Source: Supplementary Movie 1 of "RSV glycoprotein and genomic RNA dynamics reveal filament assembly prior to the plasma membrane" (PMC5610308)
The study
The authors label the RSV attachment glycoprotein G in living infected cells with a fluorescent lectin, soybean agglutinin (SBA), and follow it by live imaging. RSV particles can be spherical or filamentous.

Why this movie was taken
It is the fast live recording of labelled RSV G without drug treatment. Vero cells (green monkey kidney) were infected with wild-type RSV A2 at an MOI of 1, given SBA-Alexa Fluor 488 at 16 h post-infection, left 1 h to internalize it, then filmed on a spinning disk confocal at 37 °C. Single panel, greyscale; bright signal is SBA-488, reporting RSV G. No other marker is shown. Acquired at 12.13 Hz (about 0.08 s per image), played in real time; the file seems to repeat each image about three times. No clock or scale bar is visible in the frames supplied; the pixel size is not stated.

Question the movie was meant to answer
How do RSV G-labelled structures look, move and change shape, if at all, over seconds in a living infected cell?

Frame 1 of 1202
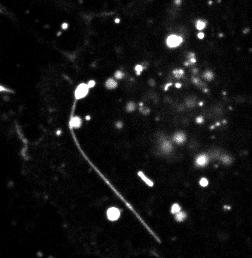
The infected Vero cell is about 17 h into producing RSV, and its G glycoprotein is spread over several kinds of structure. G is made in the ER, acquires dense O-linked sugars in the Golgi and is carried to the plasma membrane, where virions assemble, many of them as filaments. SBA binds terminal GalNAc on such sugars. Because it was added from outside, it should mark G that was at the surface, plus G taken up by endocytosis in the following hour; some host glycans may bind it too.

Much of the label sits in round bodies of very different size and brightness, probably endocytic compartments carrying G inward. Some touch as pairs, which one image cannot distinguish from fusion, fission or simple contact. There is also a stiff-looking short rod, a small curved one, and a long, smoothly bent thread with two bright bodies along its upper part. The rods could be filamentous virions or G-loaded membrane tubules; the thread could be a long tubule, viral filament or cell protrusion. Fainter bodies probably lie out of focus.

Fast imaging can now test these identities: tubules drawn out by motors should extend, retract or change shape within seconds, whereas assembled filaments should keep their length.

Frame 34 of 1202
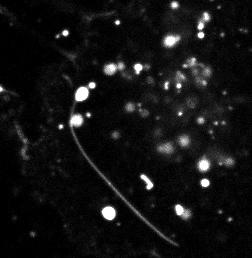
Over roughly 0.9 s, the cell's G-labelled structures move in distinct ways. The short rod stays in place but bends into an L, straightens, rotates and hooks again, with its apparent length roughly kept. It is therefore flexible, not stiff as it first looked; this could be a flexible viral filament or a membrane tubule, jostled by the cytoplasm or pulled by motors.

The long thread advances until its tip leaves the field. Two brighter spots on it shift the same way with roughly constant spacing, while the bodies on its upper part hardly move. This suggests that the thread slides lengthwise or is fed from its base, probably by motor force, rather than adding material at its tip; paired moving cargo is an alternative. Its end then reappears, bent sideways, so it may have recoiled or buckled.

Elsewhere, one small punctum makes a short run in a steady direction, consistent with motor transport, while many larger bodies shift only slightly.

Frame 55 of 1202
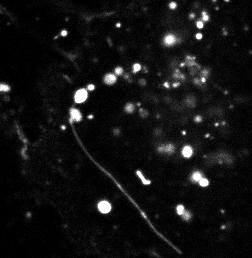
Over the next 0.6 s or so, the rod flips its bend: its hooked end straightens, then hooks toward the opposite side. Its length stays roughly constant, so a flexible object is being bent rather than a tubule growing or shrinking; viral filament still fits, though a tubule is possible.

The long thread's sideways-bent tip draws back slightly, then straightens and advances. A bright spot behind it moves the same way at a nearly fixed distance, again favouring sliding over tip growth. A shallow kink forms behind them, consistent with pushing or lateral force. At the base, the nearer of the two upper bodies moves back toward the farther one until they almost touch, their spacing falling by about a quarter, so the membrane between them shortens. The base is therefore not simply dragged along by the advancing tip; the two ends are being moved separately.

Some large round bodies are mobile too. One moves up against a neighbour, but both keep their outlines, so this is contact without visible fusion. Another shifts and sharpens, probably moving vertically into focus, as expected for endosomes tugged by motors or carried by cytoplasmic motion.

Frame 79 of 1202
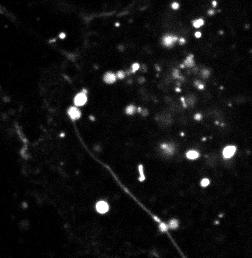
The rapid motion now separates G-loaded bodies that only looked joined. In the pair lying beyond the rod, one partner leaves in a quick, directed run and then slows, while the other stays put. They were therefore in contact, not fused. The traveller brightens and sharpens as it nears a hazy patch, which fades; it probably rose into focus, though merging with a body there is possible. The speed and direction suggest motor-driven endosome transport.

A second pair swings round and drifts to the long thread, where one member ends up overlapping it. This could be docking or chance crossing at another depth. The thread's tip leaves the field again, its two bright spots advance in the same direction, and the kink sharpens, so sliding under compression or side load still fits. The spots' spacing seems slightly wider, however, so stretching or moving cargo cannot be excluded. At the thread's base, the two upper bodies press closer, and the small companion of the farther one slides in until it is only a bump on its outline; docking, fusion and overlap look alike here.

The rod straightens, hooks, straightens again and swings upright without obvious growth, still behaving as a flexible filament of fixed length.

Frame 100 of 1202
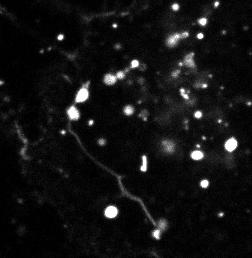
The long G-loaded thread now pulls back and buckles, as if the force extending it has been lost. Over about 0.6 s its distal half first draws taut and its old kink flattens. The end then withdraws to the body it had overlapped, and only afterwards does the middle collapse into a zigzag, with a new bend near its base. Even traced along its bends, the thread looks shorter, so my earlier emphasis on fixed-length sliding was too simple. Retraction of a motor-drawn membrane tubule fits better, although part may have left focus. Short spurs at the zigzag's corners could be tethers or branch points.

The bright spot trailing on the thread reaches that body and blends with it, and the body then moves with the retracting end, favouring attachment over chance crossing. At the base, the bump left by the small companion disappears into the farther round body, and a taper then grows from the same place as that body begins to draw away from its partner. The companion may have fused, or become the leading point on which a motor pulls; either way a soft endosome is being stretched there.

The rod drifts and bends slightly without changing length, in clear contrast to the thread.

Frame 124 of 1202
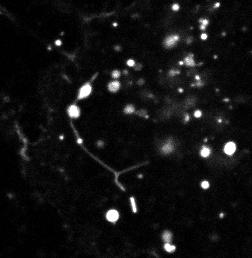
The long G-loaded thread now behaves as a branched membrane tubule. Its end comes free from the body it had overlapped, which then moves away, so any attachment was brief. The freed arm recoils, curls and shortens, while the spur at the old kink lengthens into a second arm, leaving a Y. Membrane probably flows through the junction from the slack arm into one drawn out by a motor, perhaps along a different microtubule. My earlier idea that the kink reflected compression now looks less likely than a sideways pull there.

At the base, the farther round body tapers as a short process extends from its opposite side, consistent with another tubule being pulled out.

The rod crosses the collapsing arm and continues beyond it, unbranched and similar in length, still fitting a viral filament. Its steady displacement suggests transport or cytoplasmic flow; it probably passed at another depth. A small punctum also reaches the thread, by docking or chance overlap.

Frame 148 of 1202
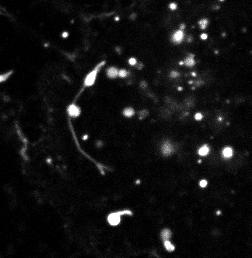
The G-loaded tubule network is now being pulled from its base while its far end collapses. The farther upper body moves steadily away behind a thickening leading process, and a thin tether lengthens between it and its partner, which hardly moves. This confirms that the two are joined by membrane, probably with a motor pulling on the leading process. At the other end, the longer arm holds briefly, then both arms shrink and their junction retreats toward the base. Membrane may be drawn back toward the growing tether, or the arms may simply have lost their motors. The punctum separates from the bowing thread, so its association was weak or a chance overlap.

The rod stays upright, then abruptly swings sideways, arches and ends up touching a large round body. Its length is similar, favouring a separate filament making contact over a newly budded tubule; docking, fusion and overlap remain indistinguishable. Nearby, a smaller body rolls around its larger partner without parting, suggesting tethering.

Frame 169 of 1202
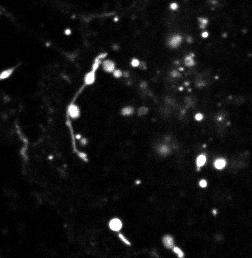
The rod now shows that it is independent of the large round body it was touching. It lifts clear, slips over or under that body until almost hidden, then emerges from the far side as a rod of similar length. Neither stable docking nor fusion therefore occurred; a flexible viral filament still fits best, though a detached tubule is possible.

The branched network continues to take up slack at its far end. The shorter arm is lost, the junction withdraws, and the remaining stub bends sharply into a swollen tip. At the base, the farther upper body stalls while its leading process lengthens, thickens and beads. Membrane and G are probably flowing from the body into this process, with beading suggesting uneven tension.

A bright endosome farther off moves, elongates and meets the punctum ahead, while a knob at its rear separates as a small punctum. This could be fission, or an overlapping vesicle left behind. The punctum near the thread returns to it beside a second body, so my "weak" association was premature.

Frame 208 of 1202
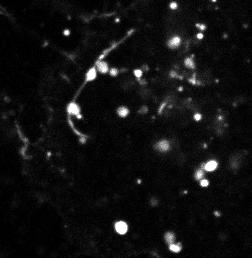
The G-loaded tubule network is now growing at its base while its far end keeps shrinking. Over about 1.1 s the leading process from the farther upper body more than doubles in reach, thinning into a nearly straight, beaded tubule, while the distal stub bows and its tip retreats. Motor pulling on the leading end probably draws out membrane; the opposite changes suit redistribution, though the ends could act independently. Two neighbours part in opposite directions: the punctum near the thread travels to the nearer upper body and touches it, while the round body beside it moves out to the stub's tip and settles there. Fusion is unproven for either.

The rod curls, then folds or tips into a compact spot, which dims to a faint, drifting blob without disappearing. Tilting end-on and moving partly out of focus explains this best; nothing shows disassembly.

In the crowded region, well away from the rod and while its compact spot is still bright, two puncta become short bars, one of them curved. They are separate objects; a tubule growing or a filament rotating into view would look alike.

The bright endosome reverses its tail, moves and dims into a cluster with two neighbours, suggesting a pliable membrane under changing pulls.

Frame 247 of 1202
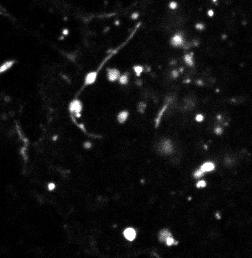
The cell's G-loaded membranes now show that the tubule's far end can regrow and that neighbouring bodies only visit it. From the tip of the stub, beside the round body that had settled there, a thin process extends sideways. That body then parts from the tubule and drifts off. Because it arrived from elsewhere, it was a visiting endosome, not a vesicle shed by the tip. The shrinkage I described at this end has reversed.

At the base, the leading process extends slightly and thins, its beads smoothing except for one knob, as expected if pulling spreads out the membrane. The body beside it departs with its small companion and leaves the tubule intact, so it was not an essential junction.

The faint blob left by the rod sharpens into a bright compact punctum, passes close to the large bright endosome without fusing, speeds away and then halts abruptly. The former rod therefore survives as a compact body, folded or seen end-on, and was probably carried by motors along a microtubule.

One of the short bars in the crowded region meanwhile becomes a longer rod that hooks and straightens. It is a second rod, distinct from the first, and is the one I call the rod from here; lengthening and tilting into focus are both possible.

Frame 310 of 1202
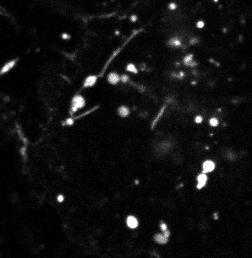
The far end of the G-loaded tubule network folds back on itself and then regrows in a new direction. Its sideways process swings round within about 0.3 s, turning the stub into a hairpin. The folded arm lengthens a little, shortens, then straightens and lengthens again, while the segment between elbow and body shrinks. This probably reflects recoil followed by a pull from a motor on another track, with membrane drawn round the elbow.

The round body that had drifted off runs further away, reverses, and returns to overlap the elbow, now with a small punctum at its side. Such reversal fits an endosome carrying opposing motors; whether it docks is unresolved.

The leading process straightens and reaches slightly further, then its tip draws back as it bows and kinks at its base, as if tension had dropped.

The rod of the crowded region drifts and loses its bend at similar length, which still fits a viral filament. In the crowded cluster, the middle body moves from its larger neighbour to the smaller one without visible fusion to the first.

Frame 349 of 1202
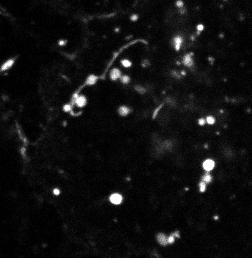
The G-loaded tubule network now slackens at both ends almost together. For about 0.5 s the folded far arm and the leading process stay fairly straight. Then the arm hooks, shortens and curls beside the nearer round body, while the leading process bows, its tip bends over and its base kinks more sharply. The elbow also draws toward the base. Motors probably lost their grip or changed tracks. Because neither end lengthens as the other retracts, simple end-to-end membrane redistribution does not explain this phase. A bright spot slips round the nearer body toward the base, either cargo within the tubule or a passing vesicle.

Farther off, a large, very bright endosome runs steadily, then halts. It lengthens along its path, then flattens crosswise, as a soft body under changing pulls would. A two-lobed body below its large neighbour resolves into two parts; one fades and returns, probably by moving vertically.

The rod looks shorter and bent; a bright, compact intermediate suggests tilting rather than retraction.

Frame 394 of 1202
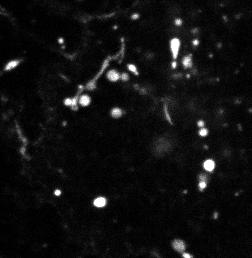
The cell's leading G-loaded tubule is reeled in and reorganized. Over about 1.2 s it first loses its bow and its basal kink flattens, as if re-tensioned, but its reach shrinks and its shaft later looks thicker. The tip then forms a crosswise bar, either a new branch pulled from another track or a fold. The body at its base dims and flattens into the line of the tubule, so its membrane may be spreading along it, or it is leaving focus. The far arm uncurls, briefly extends beyond the round bodies, then collapses again.

A bright endosome near the crowded region draws into a teardrop pointing at a small punctum, which fits pulling before fission, though a visible gap is never stable; its brightening probably reflects focus.

The rod shrinks to a compact wedge, then reappears tilted the other way and at least as long, strengthening the tilting explanation for a viral filament. The bright pair beyond it pivots without parting, suggesting a tether.

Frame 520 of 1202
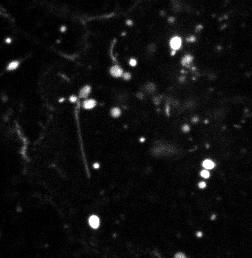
The G-loaded tubule network reverses its polarity: its leading process collapses while the opposite arm becomes a long, thin tubule. The arm briefly extends and retracts, then advances for nearly 2 s as the leading process shortens and thickens into a rounded body by the nearer one. This supports the idea that the flattened base body had spread into the process, and again fits membrane redistribution, though the ends may still act independently. The final straightness of the tubule suggests motor pulling.

The punctum derived from the first rod, after waiting for several seconds, runs toward the growing tubule, keeps pace beside it and crosses its shaft close behind the tip without stopping. That fits shared or neighbouring tracks rather than attachment.

A curved thread appears on another round body near the former tip, either a newly drawn tubule or a detached piece of the process. The teardrop endosome rounds up with its small neighbour still alongside, so tension probably relaxed without visible fission.

The second rod lengthens markedly, then shortens; tilting remains possible, but a fixed length cannot be assumed for it. The pivoting bright pair parts, so I was wrong to infer a lasting tether. The large bright endosome jumps, reverses, then travels away, as expected for opposing motors.

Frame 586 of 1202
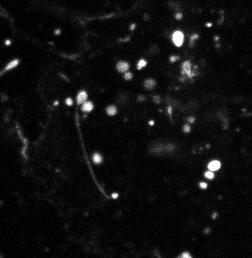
The G-loaded tubule keeps growing for another 1.8 s or so, bending into a smooth arc instead of staying straight, as if its leading motor followed a curved microtubule. The punctum that had crossed the shaft, the compact remnant of the first rod, stays just ahead of the tip and ends touching it. It could sit on the pulling end, but the gap between them varies and it arrived on its own, so shared tracks are as likely.

The large bright endosome first barely moves, then runs toward the tip, overlaps it, and continues back along the shaft as the tubule advances past it. This opposite traffic suggests plus- and minus-end motors working along the same or neighbouring microtubules. No fusion is visible, and its late dimming probably means it left focus.

The curved thread lengthens, hooks, then parts from its round body and drifts away, breaking into fainter segments. That favours a detached tubule or free filament over a tubule still anchored there.

The former teardrop endosome and its small neighbour now keep a clear gap, so they have separated, by fission of a tether or loss of contact. Another endosome near the cell's fibrous labelled edge draws out a thick tail.

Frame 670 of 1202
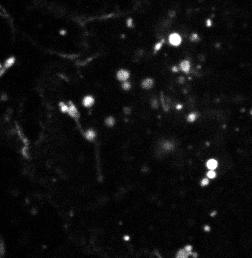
The long G-loaded tubule loses its far hold and begins to collapse. For about 1.2 s it stays extended, with the punctum riding at its tip. The punctum then runs off on its own course while the tip hooks sideways and lingers. In the last 0.4 s the distal arm lets go, swings straight and shortens by roughly 40% as it fades, though it still reaches well beyond the endosome on the shaft. The delay means the punctum was not the tip's only anchor; a separate motor on another track probably held on briefly.

The large round endosome, now on the shaft, creeps toward the base, and the tubule finally kinks there, favouring attachment over chance overlap. At the base, the rooting body tapers into the tubule and parts from its round partner, so those two were no longer firmly joined. Two small bodies close on it from the other side, without proven fusion.

Farther off, a fast punctum crosses the second rod without stopping; the rod then curls and straightens, as a flexible filament or tubule could. Another endosome advances behind a thin leading extension, as if pulled by motors.

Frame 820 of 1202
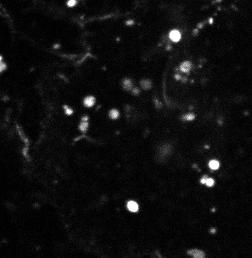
The tubule regrows behind an endosome, then collapses when the two part. About 0.7 s in, only a short stub lies beyond the endosome on the shaft. That endosome, now apparently much brighter and probably in better focus, then moves outward and the tubule lengthens behind it, first as an arc and then nearly straight. Motors on the endosome probably pulled the attached membrane, which strengthens the attachment reading. By about 2.7 s the endosome has moved clear and the tubule is a short remnant, so the link broke or slipped. The remnant later splits into two opposed arms, probably drawn along crossing tracks. Its rooting body is now well away from its former partner.

Elsewhere, a short G-positive body reaches the brightest endosome and they become one elongated outline, then a round one. Fusion is possible, but overlap followed by departure is not excluded.

The thin curved rod more than doubles its visible length within about 0.7 s and stays long, so a fixed-length viral filament now looks less likely, although tilting into focus could contribute.

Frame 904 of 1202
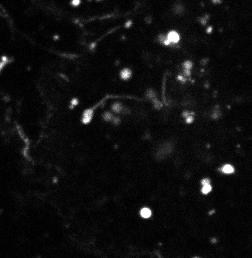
The G-loaded tubule network reverses its polarity again. One of its two opposed arms is lost within about 0.3 s; the other lengthens into an arc, while a short process emerges on the opposite side of the rooting body and holds a steady length for about 0.6 s. Over the next 1.2 s that process roughly doubles in reach, passing the round bodies, as the first arm shrinks to a stub and disappears into a brighter, two-lobed rooting body. The former round partner moves off alongside the growing tip, and a second round body then overlaps it before both fall behind, so passing endosomes may have helped draw it out or may only share its track. This second exchange strengthens the redistribution idea, although independent motors on each arm remain possible. The new tubule finally bends, its tip beside hazy endosomes near the rod; contact is unproven.

At the fibrous labelled edge, a short spur lengthens steadily, then lies clear of its original strand as a thread spanning two puncta. It may be a tubule drawn out or a filament moving free.

The very bright endosome beyond the hazy patch pulls away trailing a brief tail, as a membrane tether would, then stays tapered behind. Its two-lobed neighbour rotates without parting. The rod straightens and looks somewhat shorter, so retraction and tilting both remain possible.

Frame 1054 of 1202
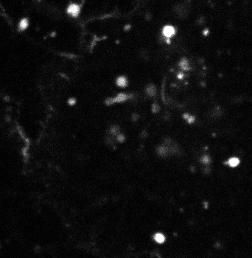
The cell's G-loaded tubule loses its far hold within about 0.7 s. As its outer arm withdraws, a short branch sprouts at its bend, making a brief Y, but both branches then shrink and no long arm grows in return. Simple redistribution into an opposite tubule therefore fails here; the rooting body probably reabsorbed the membrane. Over the next 3 s or so, that body moves in the direction the tubule had pointed and stretches into a thick, tapered bar, as if motors now haul and deform the whole compartment.

Near the fibrous edge, the thread spanning two puncta releases the farther one, recoils into a hook and becomes a short Y. Branching and recoil favour a membrane tubule over a viral filament.

The two-lobed bright body resolves into separate spots, touching and parting before fading, probably out of focus, so my "without parting" no longer holds. The large round endosome runs outward with pauses, then reverses, consistent with opposing motors. Another bright endosome enters stretched along its path, then rounds up. The rod stays nearly still, with no sustained extension or retraction, so its identity remains open.

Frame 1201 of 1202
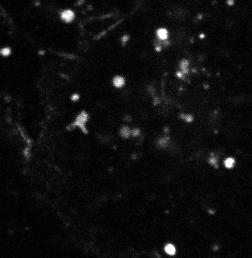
The rooting body of the G-loaded tubule network now travels behind its own membrane process. Over about 4 s it compacts, then draws out a thin tapered tail that leads its steady movement away from the large round endosome. Its trailing side rounds up, giving a teardrop. This fits motors pulling a narrow membrane tip with the compartment following. In the last 0.7 s or so, the tail shortens and a second process appears beside it, probably pulled along a different track.

Near the fibrous edge, the short Y opens into a long thread, curls into a loop, then straightens again. Its length traced along the bends seems roughly similar throughout, so my preference for a tubule was too strong; a flexible viral filament folding back on itself is again plausible.

The brightest endosome and its small neighbour now show a gap, by fission or loss of contact. The spiked endosome rounds up, suggesting relaxed tension. The rod barely changes, leaving its identity unresolved.

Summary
SBA reports RSV G that was at the surface or had been internalized, perhaps with some host glycans. In this cell, G sits mainly in round, probably endosomal bodies, in one branching tubular network and in a few rods and threads. Motors probably pull membrane into tubules along microtubules and haul endosomes; when the hold is lost, the membrane recoils.

The long tubule present at the start buckled at 2–3 s and formed a Y by 3.4 s. Its far end then shrank while a leading process grew from its base, where a small companion had merged into the outline, reaching well out by 8.5 s. From about 11 to 14 s that process collapsed and an opposite arm grew, arcing far out by 16 s and letting go at 18 s. A tubule regrew behind an endosome, which then left it (18–22 s). Polarity switched again by 25 s, and the new arm shrank soon after. The rooting body finally moved behind its own tapered tail and ended with two short processes (33 s). Throughout, endosomes ran, paused, reversed and met, mostly without visible fusion. The first bright rod bent at steady length for nearly 5 s, collapsed to a compact spot and ran off as a punctum that later met the tubule's tip; the longer rod seen afterwards is a different object.

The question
G-labelled structures are round bodies, puncta, flexible rods, and long, sometimes branched tubules. They move by directed runs with pauses and reversals, and many change shape within a second: tubules extend, branch, fold and collapse, while endosomes stretch and round up. The movie answers this clearly for appearance, movement and shape change: frames 1, 124, 310 and 586 show the tubule extended, branched, reoriented and regrown; frame 1201 shows its compact rooting body with two processes.

It answers only partly what the structures are. The authors' supplement calls the rapidly extending structures RSV filaments, and later work cites the study as evidence that viral RNA and membrane glycoprotein assemble before reaching the plasma membrane [PMC9262236]. In the study's two-colour movie, a branching G structure also carries genomic-RNA signal along its processes. The long structure here may therefore be a viral filament forming on membrane, a G-loaded endosomal tubule, or both; one label in one plane cannot decide. The movie alone does not show what drives the motion, but the companion nocodazole movie supports a need for microtubules: images 1 s apart correlate at 0.99 there, against 0.82 without drug and 0.69 here, though these are different cells. Without a pixel size, I cannot give speeds.

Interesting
First, one arm often shrank as another grew (frames 394–520 and 820–904), suggesting arms compete for shared membrane. Confidence is moderate to low, since both ends slackened together by frame 349 and no long arm replaced the one lost after frame 904. Cutting one arm by laser while measuring the other, with a membrane dye and labelled microtubules, would test this.

Second, a tubule lengthened behind a moving endosome and collapsed once they parted (frames 670–820), and a later arm grew alongside two passing endosomes (frames 859–892), so endosomes may tow each other's membrane. Confidence is moderate for the first case and low for the second. Volume imaging with Rab markers, plus kinesin or dynein inhibition, would test attachment and drive.

Third, strands at the fibrous labelled edge stayed almost in place for the whole movie (frames 1–1201), while a thread beside them folded and straightened at roughly similar length. This could be a surface-anchored G pool, perhaps filaments or cell protrusions, separate from mobile endosomes. Confidence is low for its identity. Surface-only anti-G staining, viral RNA probes and correlative electron microscopy would distinguish these.

